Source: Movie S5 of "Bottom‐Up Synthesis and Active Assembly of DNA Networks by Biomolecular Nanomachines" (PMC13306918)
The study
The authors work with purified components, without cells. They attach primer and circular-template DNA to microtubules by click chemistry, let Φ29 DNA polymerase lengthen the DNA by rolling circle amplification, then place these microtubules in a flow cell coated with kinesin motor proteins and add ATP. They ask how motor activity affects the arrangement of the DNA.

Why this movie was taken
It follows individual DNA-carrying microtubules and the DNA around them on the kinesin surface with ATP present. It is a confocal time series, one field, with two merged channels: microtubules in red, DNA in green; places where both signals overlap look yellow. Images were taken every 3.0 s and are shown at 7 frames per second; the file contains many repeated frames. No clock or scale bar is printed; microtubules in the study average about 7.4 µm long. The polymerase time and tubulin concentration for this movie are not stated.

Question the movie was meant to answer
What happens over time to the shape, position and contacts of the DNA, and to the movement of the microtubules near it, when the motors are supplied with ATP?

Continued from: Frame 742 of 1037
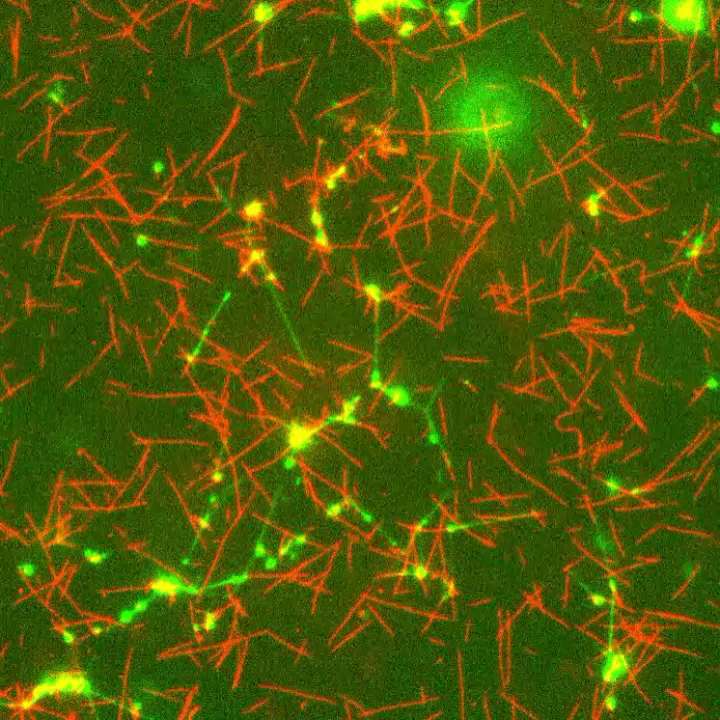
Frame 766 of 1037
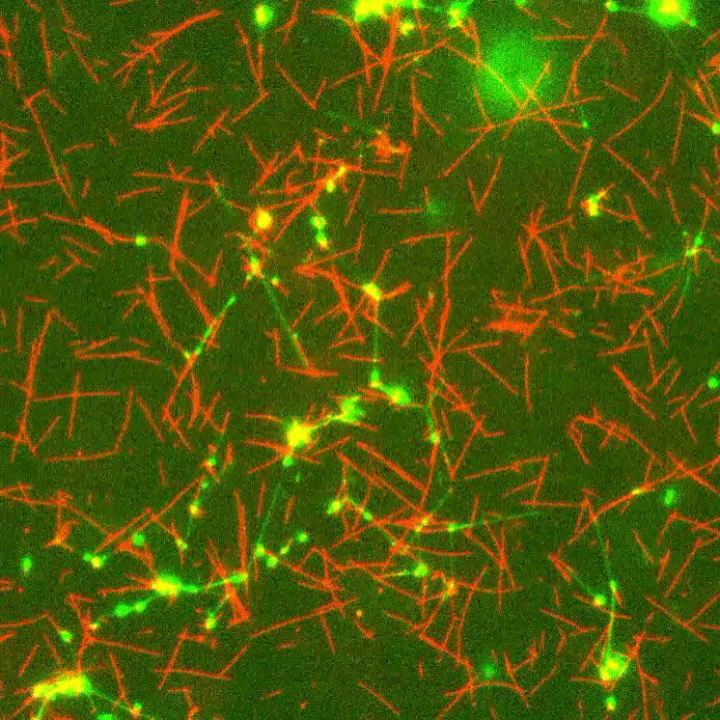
Motor pulling now moves even the upper-right anchor together with its satellite. Soon after mid-interval that clump shifts abruptly by more than 1 µm toward the satellite's side; by the end the satellite lies farther out with a straight DNA link between them. This favours a pull through their shared tether, perhaps combined with weakened surface attachment.

Filaments crowd around the central strand's upper end by mid-interval and partly clear by the end, so its DNA probably captures them only for a time; the strand hardly moves. To its right, microtubules pile up with no visible DNA, perhaps crossing filaments jamming or pinned by defective motors. A lobed coil nearby appears, splits in two and fades, drifting past uncaptured.

The DNA below the left chain jumps late, yet the thin strand beneath survives, gaining a bead. The lower-left vertical chain ends shifted upward.

The long strand right of the arch stays traceable along its whole length at an unchanged angle.

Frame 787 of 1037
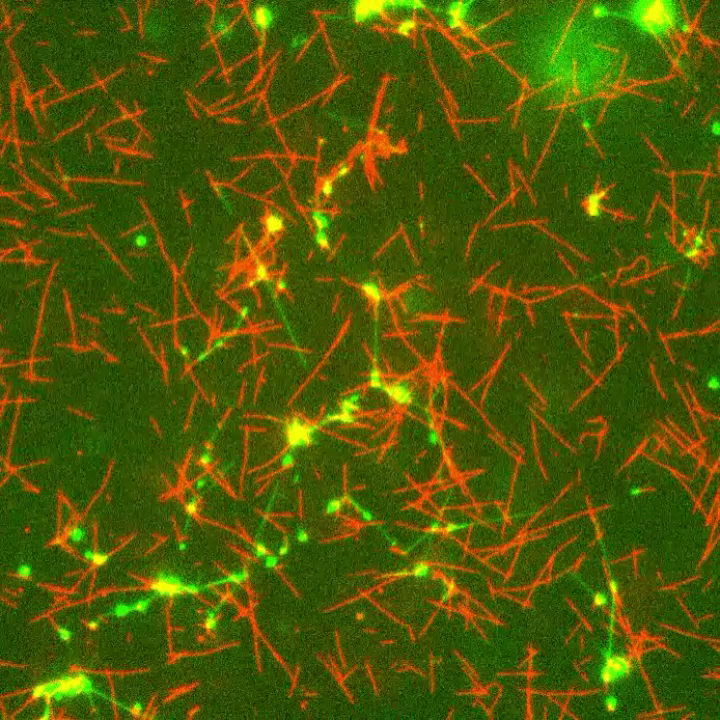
DNA around the left chain is again collecting filaments as the motors drive them. A microtubule curls into a loop against the chain's upper DNA piece early on. By the end a dense bunch spans from there to the cluster below, and both DNA masses have shifted slightly, consistent with pinned tips and uneven pulling. Filaments also accumulate from mid-interval at the persistent knot above right of this chain. Faint DNA runs nearby and may anchor them, though defective motors could too.

On the thin strand below the cluster, the bead slides to the lower end early and is gone by mid-interval, while the strand stays straight. The bead was probably a movable coil, pulled off or drawn out, rather than a fixed anchor. The left-hand strand swings to a shallower angle and ends bent, suggesting a sideways pull.

The DNA-free pile-up disperses, so it was a temporary jam. A drifting coil nears the central strand's upper end, then blurs, apparently uncaptured. The upper-right anchor and satellite shift together again, with their link intact.

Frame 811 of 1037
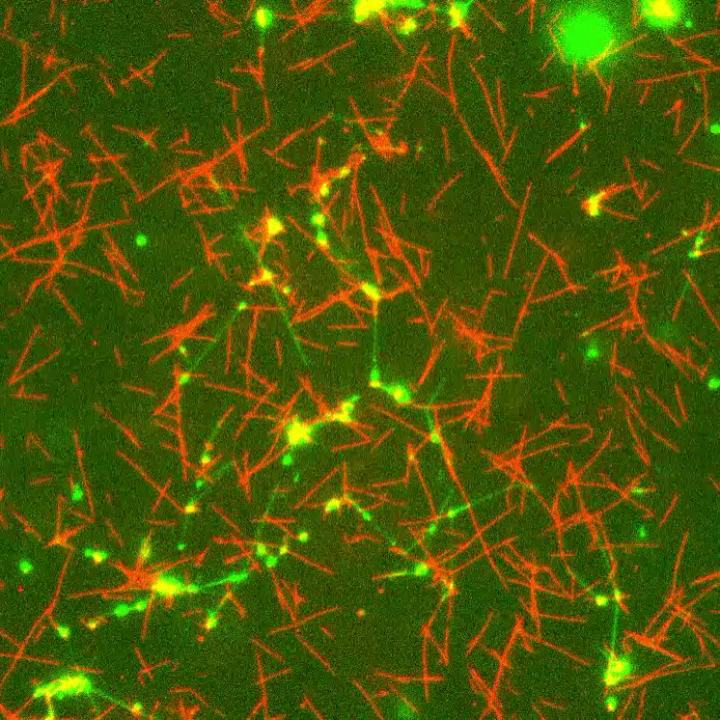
Motor pulling probably takes up slack in the DNA again. The bent left-hand strand straightens early and lengthens by roughly a third as its lower end moves outward, then stays taut. The bunch of filaments between the left chain and the cluster below largely clears, but a looped microtubule lingers. As it clears, the thin strand below the cluster proves nearly collinear with a faint strand above it, so both may belong to one tether running through the cluster.

The drifting coil I called uncaptured stays around the central strand's upper end, moving from its right side to above it. By the end, a faint DNA thread leads from there toward the two adjacent clumps, where filaments had lined up earlier. The coil was perhaps captured and drawn into a bridge.

Right of the arch, the long strand swings to a steeper angle from mid-interval without breaking, consistent with a moving outer attachment. Late on, microtubules radiate from the lower-left clump, which barely moves. A large coil hovers beside the upper-right anchor, hiding its satellite link.

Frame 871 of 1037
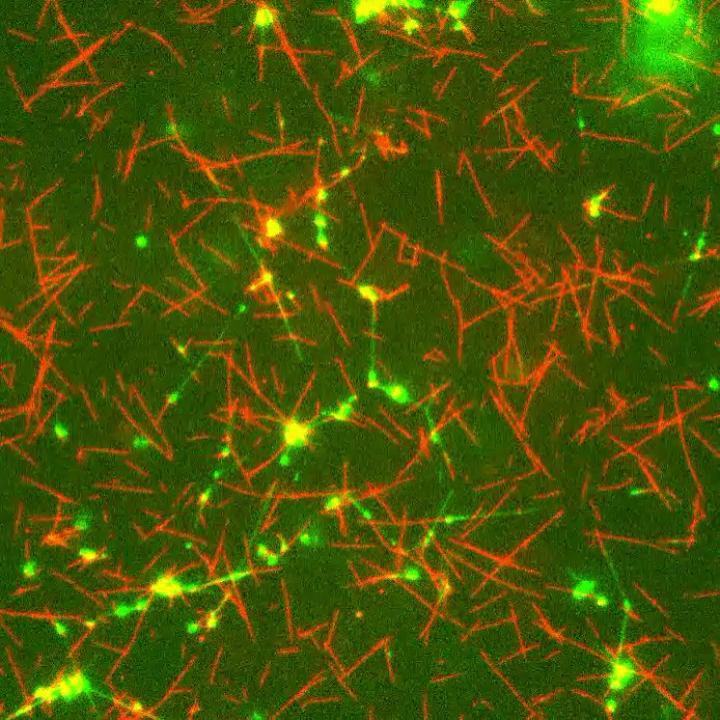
Motor pulling keeps redirecting and drawing out tethers without cutting them. The long strand right of the arch gives up its steep angle after mid-interval and swings to nearly horizontal at similar length, fitting an outer end passed between or towed by gliding filaments. Late on, the left-hand strand reaches about 1-2 µm farther, and at the same time its upper bead abruptly loses about a fifth of its DNA signal, so that coil is probably feeding the extension.

As filaments clear around mid-interval, a forked DNA strand shows faintly joined to the pair beside the central clump, a likely junction of shared tethers. Microtubules bunch at the bead below the fork by the end, perhaps snagged there.

The bridge I inferred from the central strand's upper end is no longer traceable, and a compact coil reappears left of the strand, so capture was at best temporary. The large coil beside the upper-right anchor repeatedly moves and blurs but stays close, suggesting a loose tether. At lower right, the bead on the upright strand slides about 1 µm downward and outward, carrying the strand with it; new DNA gathers beside it only at the end, and its attachment is uncertain.

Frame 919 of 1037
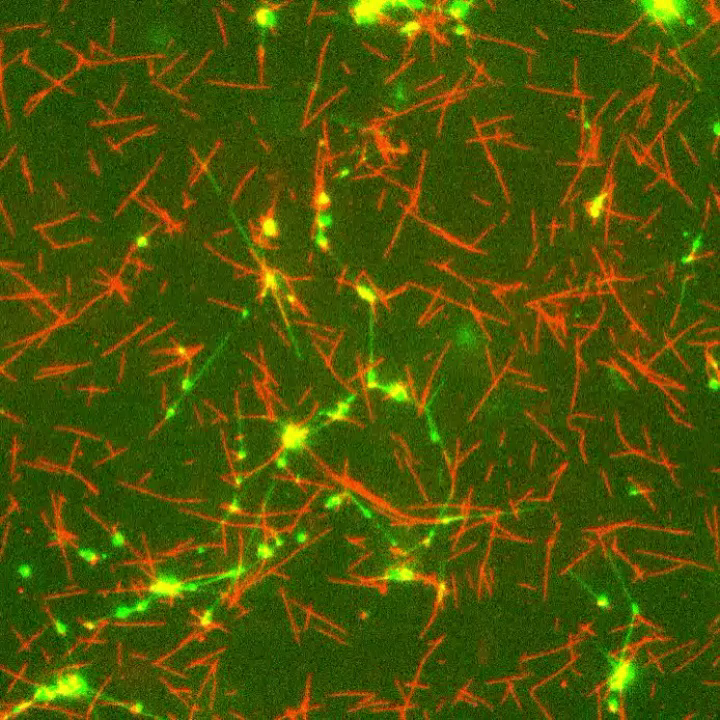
Motor-driven filaments are loading the DNA tethers collectively as well as one by one. From just after mid-interval, microtubules line up in a curved stream from near the central clump, along the arch's right flank, to the long horizontal strand. The stream lasts to the end, yet that strand keeps its angle. Collisions could align the filaments, but DNA there probably helps guide or hold them.

The thin strand through the cluster below the left chain becomes traceable well above it by mid-interval and stays straight, supporting a single tether, either drawn out or newly in focus. The lower-left vertical chain swings more upright and straightens, consistent with renewed tension.

Captures remain reversible. A coil reaches the lower end of the forked strand by mid-interval, then blurs and leaves. The large coil beside the upper-right anchor also departs, so my loose tether was at most temporary; a straight strand now shows there. The DNA beside the lower-right bead goes early, exposing a thin strand from the bead.

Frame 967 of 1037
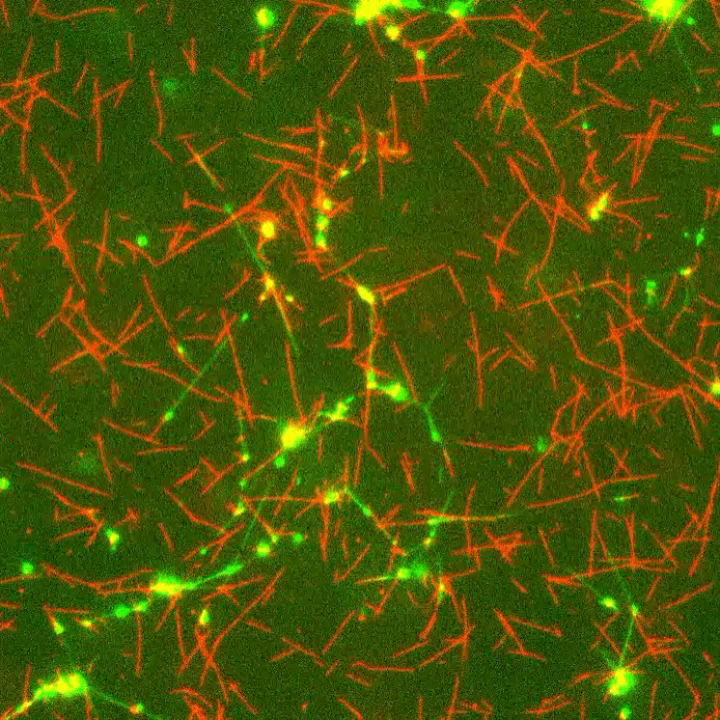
Motors clear filaments from several DNA contacts while anchored tethers stay loaded. The curved stream along the arch's right flank disperses before mid-interval, yet the horizontal strand keeps its angle. Any DNA guidance of that stream was therefore short-lived, and collisions may explain much of it.

The left-hand strand loses its middle bead and, after mid-interval, runs thin and straight up to the separate bead beyond its former upper end. That coil was probably drawn out into the extension or carried off after gathering filaments at the lower end.

From mid-interval, microtubules align along the central strand, which bends slightly between fixed ends, consistent with sideways loading by bound or passing filaments. A diffuse coil beside its lower end leaves uncaptured.

To the right, filaments bunch around a faint straight DNA thread, then loosen without breaking its line, suggesting temporary snagging. Late on, a bead appears below the top clump, possibly pulled from it, and filaments crowd again between the left chain and its neighbouring cluster.

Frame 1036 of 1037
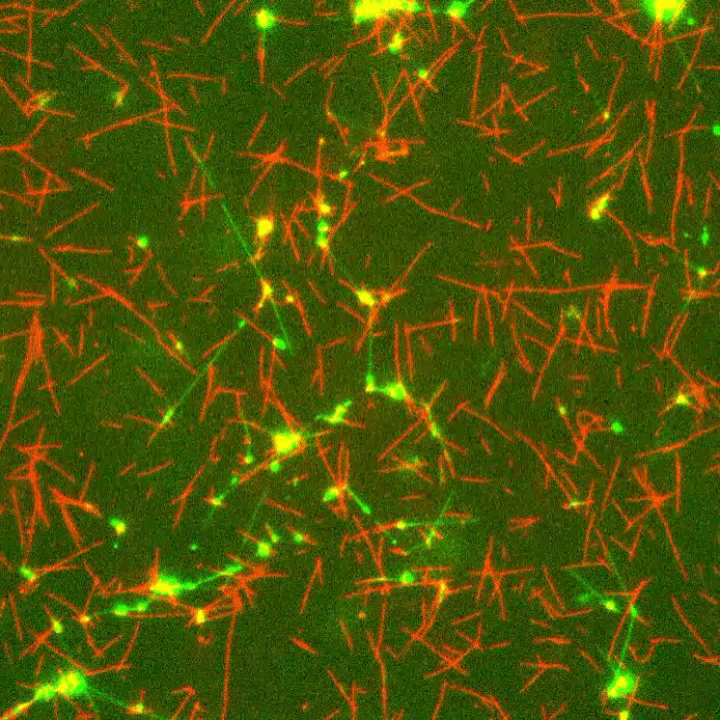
Filament pulling shifts another DNA anchor. Near the right edge, microtubules crowd around a DNA clump early on, and it jumps inward by about 2 µm in one 3 s step, then creeps more than 1 µm farther before settling. The crowd clears soon after the jump and the clump keeps its new position, consistent with a collective pull followed by release.

The horizontal strand right of the arch shortens abruptly before mid-interval, so its outer contact probably failed and the coil partly recoiled. The central strand straightens early as filaments leave, supporting my sideways-loading reading. The thin strand through the cluster below the left chain remains straight and traceable for about 15 µm above it, gaining a bead near its lower end late on.

The central clump shifts slightly, and its bridge to the neighbouring pair ends thinner, probably strained. Beads below it swing sideways.

At the end, filaments still glide among persistent tethers. Across the movie, motors have stretched, redirected and sometimes detached DNA, while most filament captures were brief.

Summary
Anchored kinesins use ATP to drive microtubules across the surface at about 0.5 µm/s, unchanged through the movie. Some filaments catch rolling-circle DNA, so motor force reaches DNA coils that act as soft, extensible tethers. The recording is 199 images taken 3 s apart over a 75 µm field, about 10 minutes; ten file frames are about 7 s.

By frame 187, the start, DNA already formed clumps, beads and straight strands. A compact piece was carried more than 25 µm at gliding speed (187–268). A DNA-bearing filament reached the pair beside the central clump, which ended bridged to that clump (353–391). Two strands were then drawn out (369–412): one reached about 20 µm and recoiled by 429, the other, about 17 µm, persisted. Tethers also slid lengthwise (495–545), swung (803–871) or let go; the left chain split near 597. The upper-right anchor moved nearly 4 µm around 715–795. The left-hand strand grew from about 8 µm (436) to about 14 µm (1036). The central clump crept 6–7 µm one way, while the lower-left clump barely moved. Filaments gathered around DNA mostly in brief knots.

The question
The movie answers largely. With ATP present, DNA was drawn into thin, straight strands whose growing ends kept close to gliding speed (369–412), which points to motor-driven filaments rather than flow. It changed angle (803, 871) and shifted as whole clumps (285, 757, 983). Contacts formed and failed repeatedly, yet the total length of thin strands in the field stayed near 350 µm, so the network was rearranged rather than enlarged. Moving microtubules within about 1 µm of DNA glided as fast as those farther away, but about 44% of short filament segments close to DNA were stationary over 3 s against about 5% far from it. DNA therefore stops some filaments without measurably slowing those still moving. Hidden threads remain inferred. There is no ATP-free comparison in this movie, and it cannot show how the network first formed.

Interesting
1. The central clump creeps 6–7 µm one way, with a single step of almost 1 µm in 3 s (285), while the central strand's upper end moves only about 1 µm (187–1036). Beads elsewhere drift together by less than 1 µm, so stage drift does not explain it. Random pulls may be ratcheted by uneven anchoring; the cause is uncertain. Test: track clumps against fixed beads, with and without ATP, and with flow reversed.

2. The left-hand strand's upper bead loses about a fifth of its DNA signal as the strand extends (855–867), while an isolated bead stays steady. Compact coils may be reservoirs that unspool under load. This is moderately confident, from one event, since part of the bead could also be carried off. Test: measure DNA intensity along single strands, and pull coils with optical tweezers after different polymerase times.

3. A microtubule knot above right of the left chain persists from 187 to 1036, at about twice the field's filament density, and short DNA strands lie in it throughout, whereas most other knots disperse. DNA may hold it, but dead motors or filament aggregation could too. Test: add nuclease during imaging, and label inactive motors.

